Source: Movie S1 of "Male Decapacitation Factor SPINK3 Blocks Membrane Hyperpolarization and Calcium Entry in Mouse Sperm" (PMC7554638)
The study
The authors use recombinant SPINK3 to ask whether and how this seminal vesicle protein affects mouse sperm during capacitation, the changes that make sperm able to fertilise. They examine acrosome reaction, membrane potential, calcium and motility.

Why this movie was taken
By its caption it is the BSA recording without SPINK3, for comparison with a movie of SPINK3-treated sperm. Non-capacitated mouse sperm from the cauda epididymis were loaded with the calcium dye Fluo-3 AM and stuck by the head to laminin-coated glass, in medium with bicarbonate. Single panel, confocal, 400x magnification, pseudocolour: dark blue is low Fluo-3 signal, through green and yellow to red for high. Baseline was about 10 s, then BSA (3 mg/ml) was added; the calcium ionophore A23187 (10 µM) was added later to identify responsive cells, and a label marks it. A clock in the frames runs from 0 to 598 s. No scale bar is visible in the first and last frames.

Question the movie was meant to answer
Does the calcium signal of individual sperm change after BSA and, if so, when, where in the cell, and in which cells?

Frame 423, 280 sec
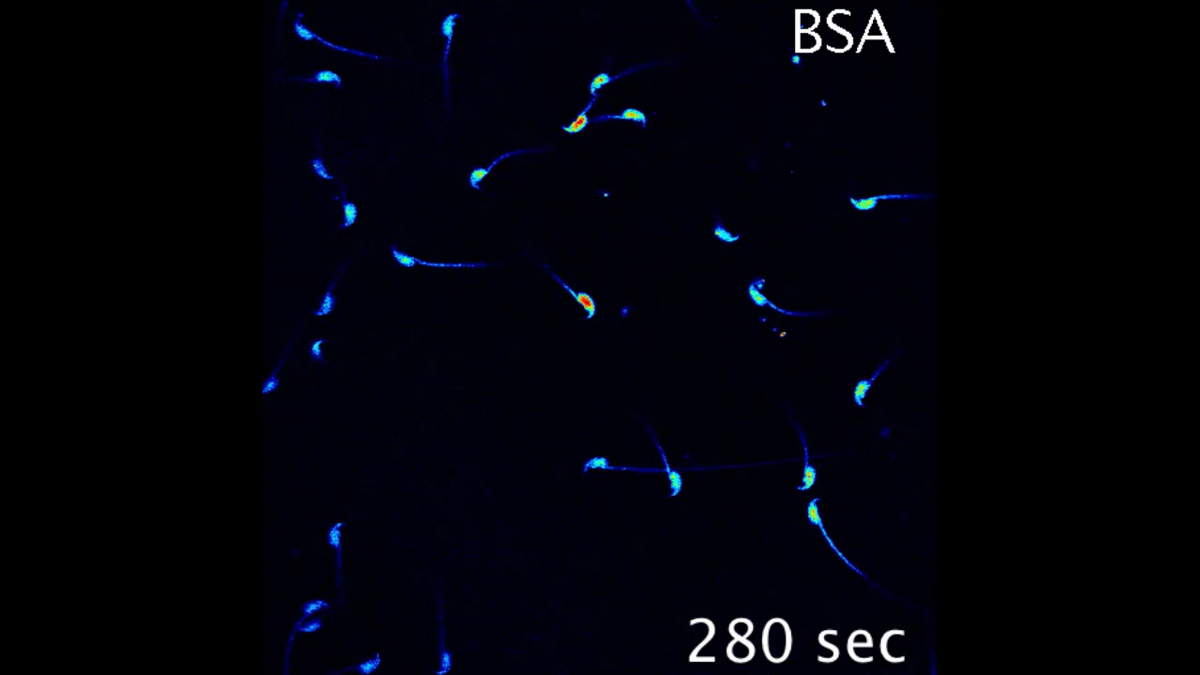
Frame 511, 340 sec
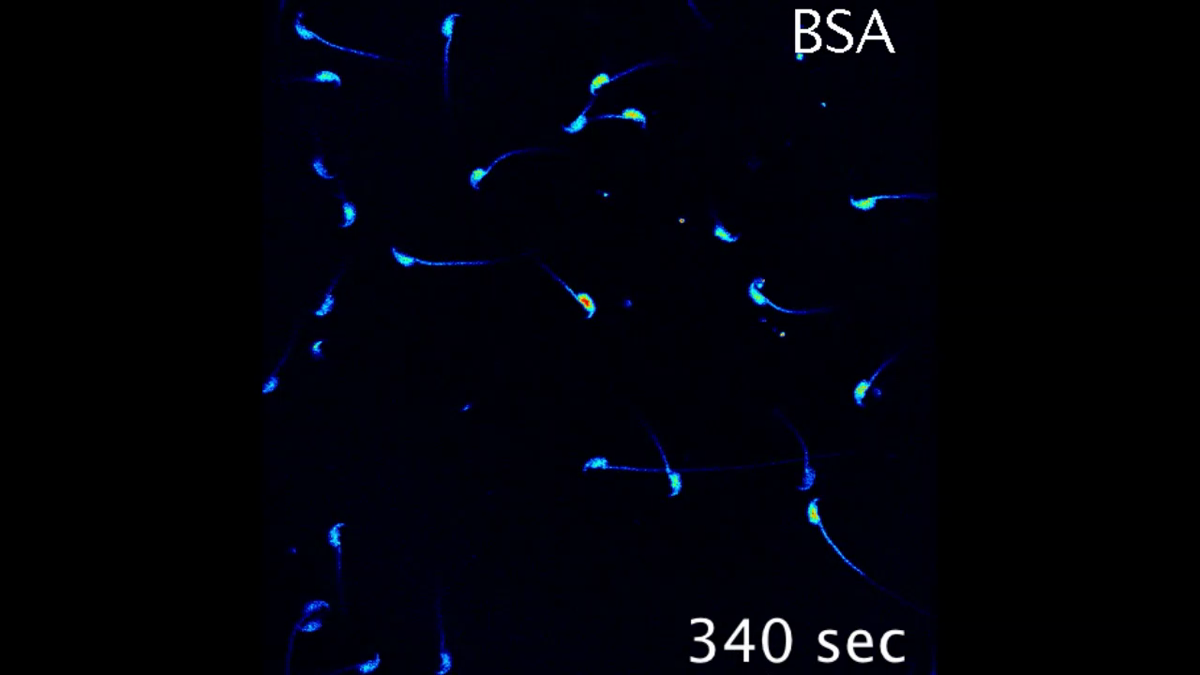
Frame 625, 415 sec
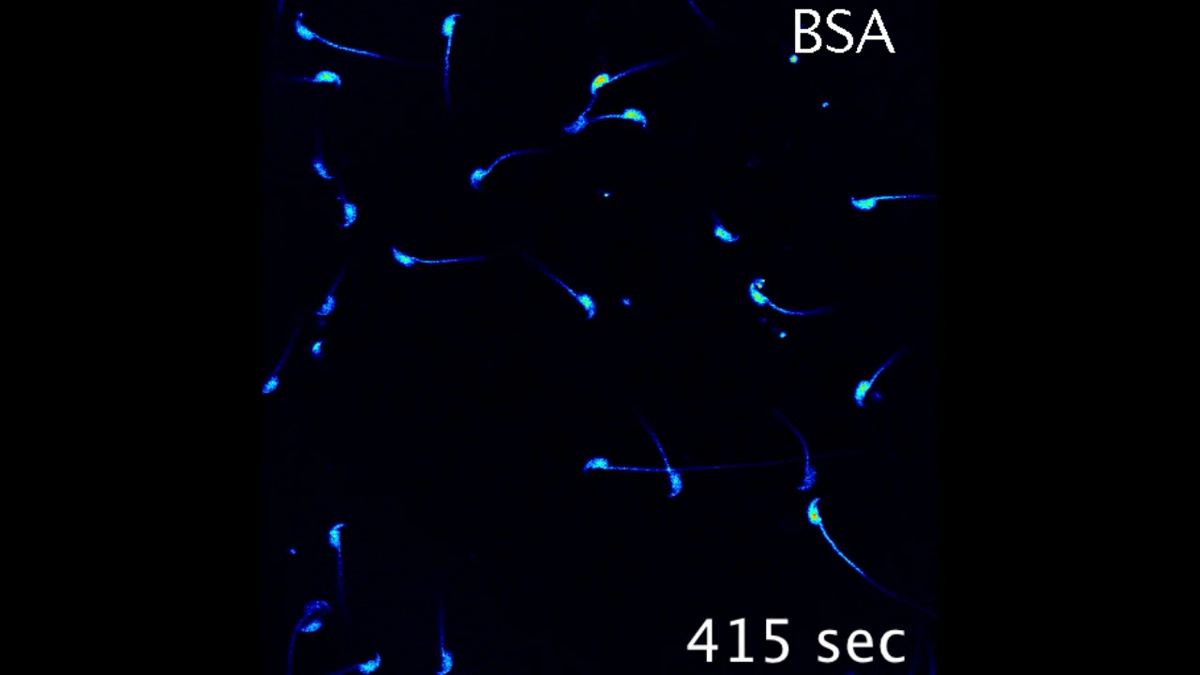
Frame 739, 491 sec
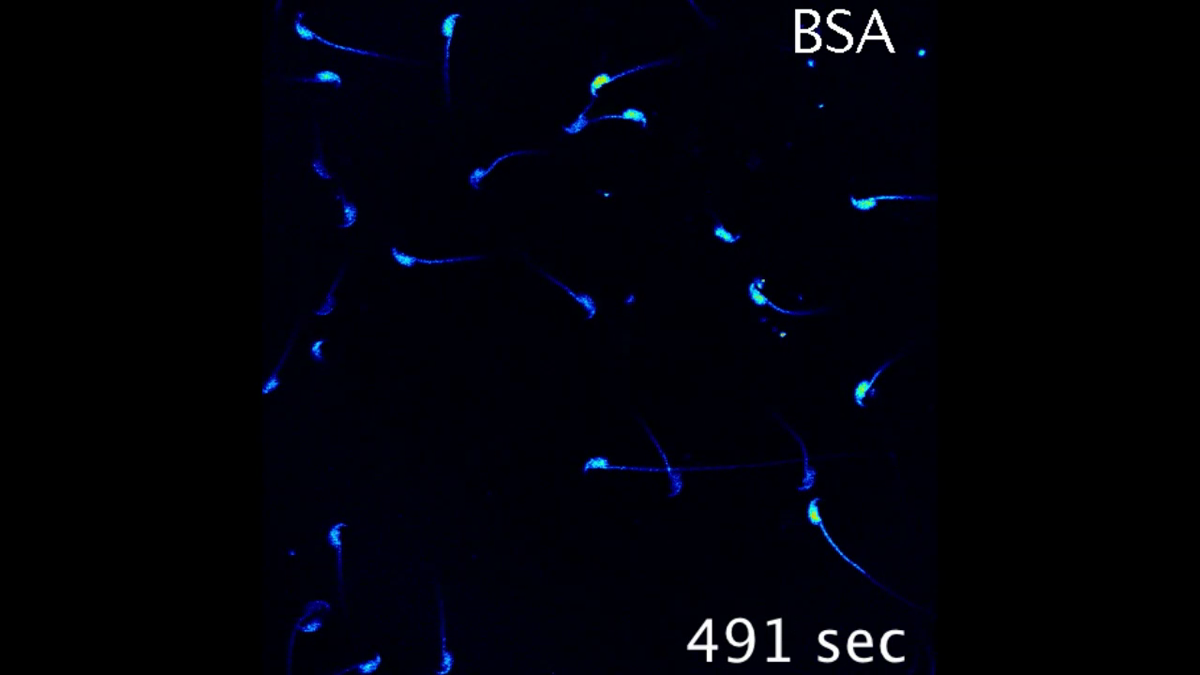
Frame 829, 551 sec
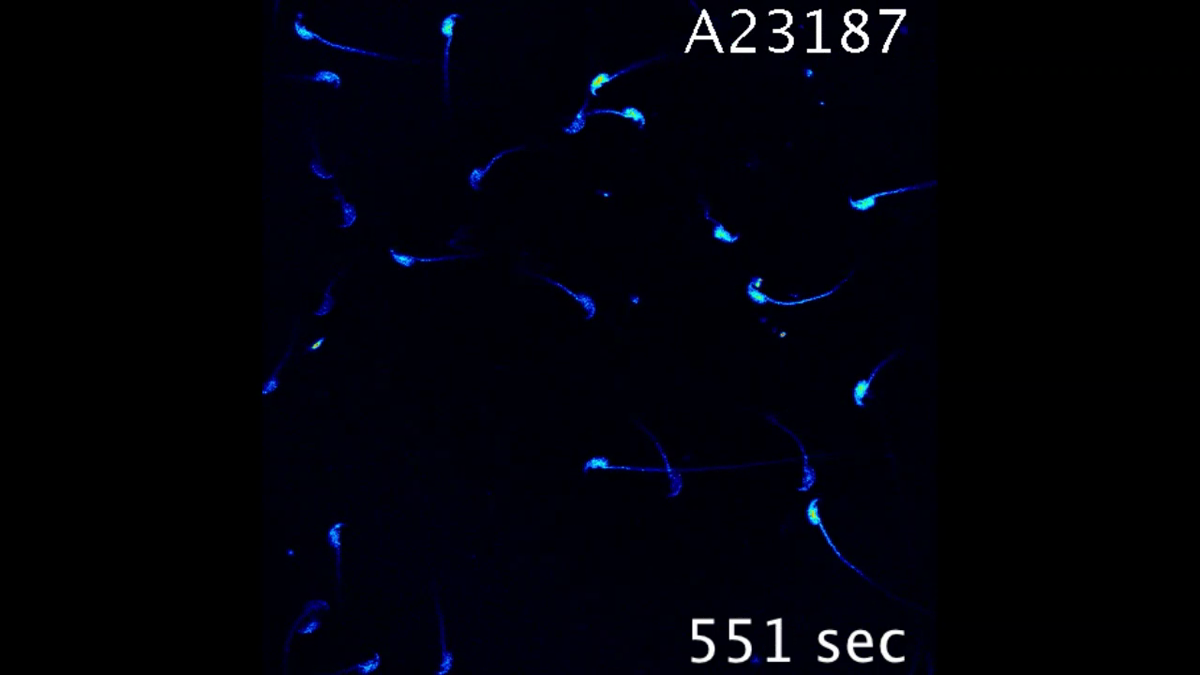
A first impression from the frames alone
The BSA calcium plateau ends cell by cell, although no washout is seen or stated. Frames: the three strong heads begin to fall at about 218, 280 to 290 and 350 s. Dimmer heads follow, and several reach their own pre-BSA Fluo-3 level while close neighbours stay high. The later A23187 rise shows that the faded heads kept usable dye. Inference: each sperm may switch from net calcium entry or release to net extrusion by itself, through membrane potential, pH, channel inactivation or pump activity. The background asks about the rise, not its termination, so this two-class outcome is unexplained.

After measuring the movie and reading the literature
Sperm calcium plateaus end one cell at a time
In one movie of mouse sperm given albumin, nine of 25 traceable heads lost more than half of their raised calcium signal at different times within nine minutes, while the other 16 kept more than half, and the dye in the faded heads still worked.

Albumin raises head calcium in nearly every traceable sperm of this single control recording. Does the plateau then end cell by cell? In 9 of 25 heads it does: they lost more than half of their rise before the ionophore, while 16 kept 58-97%. Half-fall times run from 295 to 478 s on the movie clock. Fading heads lie beside stable ones; in the lower pair the upper head falls almost to its starting level while the lower, 39 px away, keeps 84%.

What this film cannot test comes first. There is no inert dye, lower laser dose, second BSA-only movie, voltage or pH signal, or inhibitor, so the cause is untested.

Optics alone do not explain the falls. The same nine heads emerge after correction by their nearest stable neighbours, and with other region sizes. Leading faded heads stay sharp and in place. Bleaching and leakage fail because A23187 returns all nine to 83-95% of plateau, nearly together. A shared drift on the left and dips at each addition are real but secondary.

Several measurements narrow the first reading. Only four of nine faders end within 15% of baseline; five stay 1.3-1.8 times above. Holders sit at the ionophore level (median ratio 1.03), so the plateau is probably near the dye ceiling and 'onset' marks calcium leaving it. Ten of 16 holders are already below 85% of their rise at the end, and the count of faders moves from 8 to 14 with the cutoff. Two groups fit better statistically, but one broad spread of fall times, cut short by the ionophore, is favoured.

The clock may also hide a pause near 300 s. The two heads then falling steeply drop abruptly, but a third does not, and the field-wide change is only sixth of 345. I call this probable; timings after it are uncertain.

The best account is a true decline of head calcium timed by the individual cell. Light dose or dye load may affect timing: three of three brightest heads fade against six of 22 others, a cutoff chosen afterwards, while across all heads brightness does not predict retention.

The SPINK3 movie gives no clean repeat. The paper scores at 60 s and plots to about 100 s; one of four control traces falls, without comment. Xia and Ren report the same rise but, in the text read, not its ending. What is left as new is a count and a spread of times in one recording.

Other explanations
FOCUS OR TILT (about 7% as main cause). For: left-side heads share a slow rise to about 410 s and later fall, and heads dip at both additions. Against: same nine faders after local correction; neighbours 39-48 px away hold; sharp outlines.
BLEACHING OR LEAK (about 2%). Against: 9 of 9 restored to 83-95% of plateau, holders 77-94%.
PHOTOTOXICITY OR DYE LOAD (about 25% as contributor to timing; about 10% as main cause). For: the 3 of 3 heads with peak above 170 fade, against 6 of 22 dimmer ones (Fisher p=0.037, cutoff chosen after seeing the data); brighter faders fall earlier (rho -0.70, p=0.036, n=9). Against: over 25 heads retention does not follow peak (rho -0.13, p=0.54). A lower-laser test cannot be run.
MISSING TIME OR DISPLAY: may explain the step at frame 451, not the smooth falls on either side.
CELL DEATH (about 3%). Against: dye retained and responsive. Flagellar beating, which the authors required, could not be scored.
LOCAL LOSS OF BSA: unlikely, since close neighbours hold; bath exchange is not described in the Methods read.

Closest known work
NEAREST: PMC2775032 (Xia and Ren 2009), opened and text read, figures not viewable. Same: single mouse sperm, BSA-evoked CatSper1-dependent head rise, ionophore control; 98% (107/109) respond within 20 s and 17% (10/58) show a second rise after more than 2 min. Different: the text read does not measure when the first rise ends or how this varies. Its traces may show declines.
PMC5972555 (human, progesterone), opened by passages: transient then plateau with cell-to-cell variation and oscillations; different species and stimulus.
PMC9570455, PMC8505895: search abstracts only, not opened.
LEFT AS NEW: only the count and spread of late plateau endings during continued BSA (9 of 25, 295-478 s on the movie clock). Searches for sperm calcium clearance found nothing directly relevant in this open collection, which is not proof of absence.

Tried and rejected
Spatial clustering of faders: none (p=0.70). Retention against peak, baseline, x position or fold rise: none significant. Local drift correction, region size and gamma: did not remove the finding; gamma 1.6 adds one head. Tail-motion proxy: did not separate the groups and is too coarse for beating. Keyframe refresh as cause of the frame-451 step: unlikely, since other keyframes show no such step in those heads. Whole-field change as proof of a splice: failed, 6th of 345. Movie 2 at frame 451: no step above about 6 units, but no head was falling fast, so uninformative. Half-maximum area as focus score: too noisy in dim heads. Midpiece readings of head 16 (box) and 19 (annulus) were contaminated and not used.

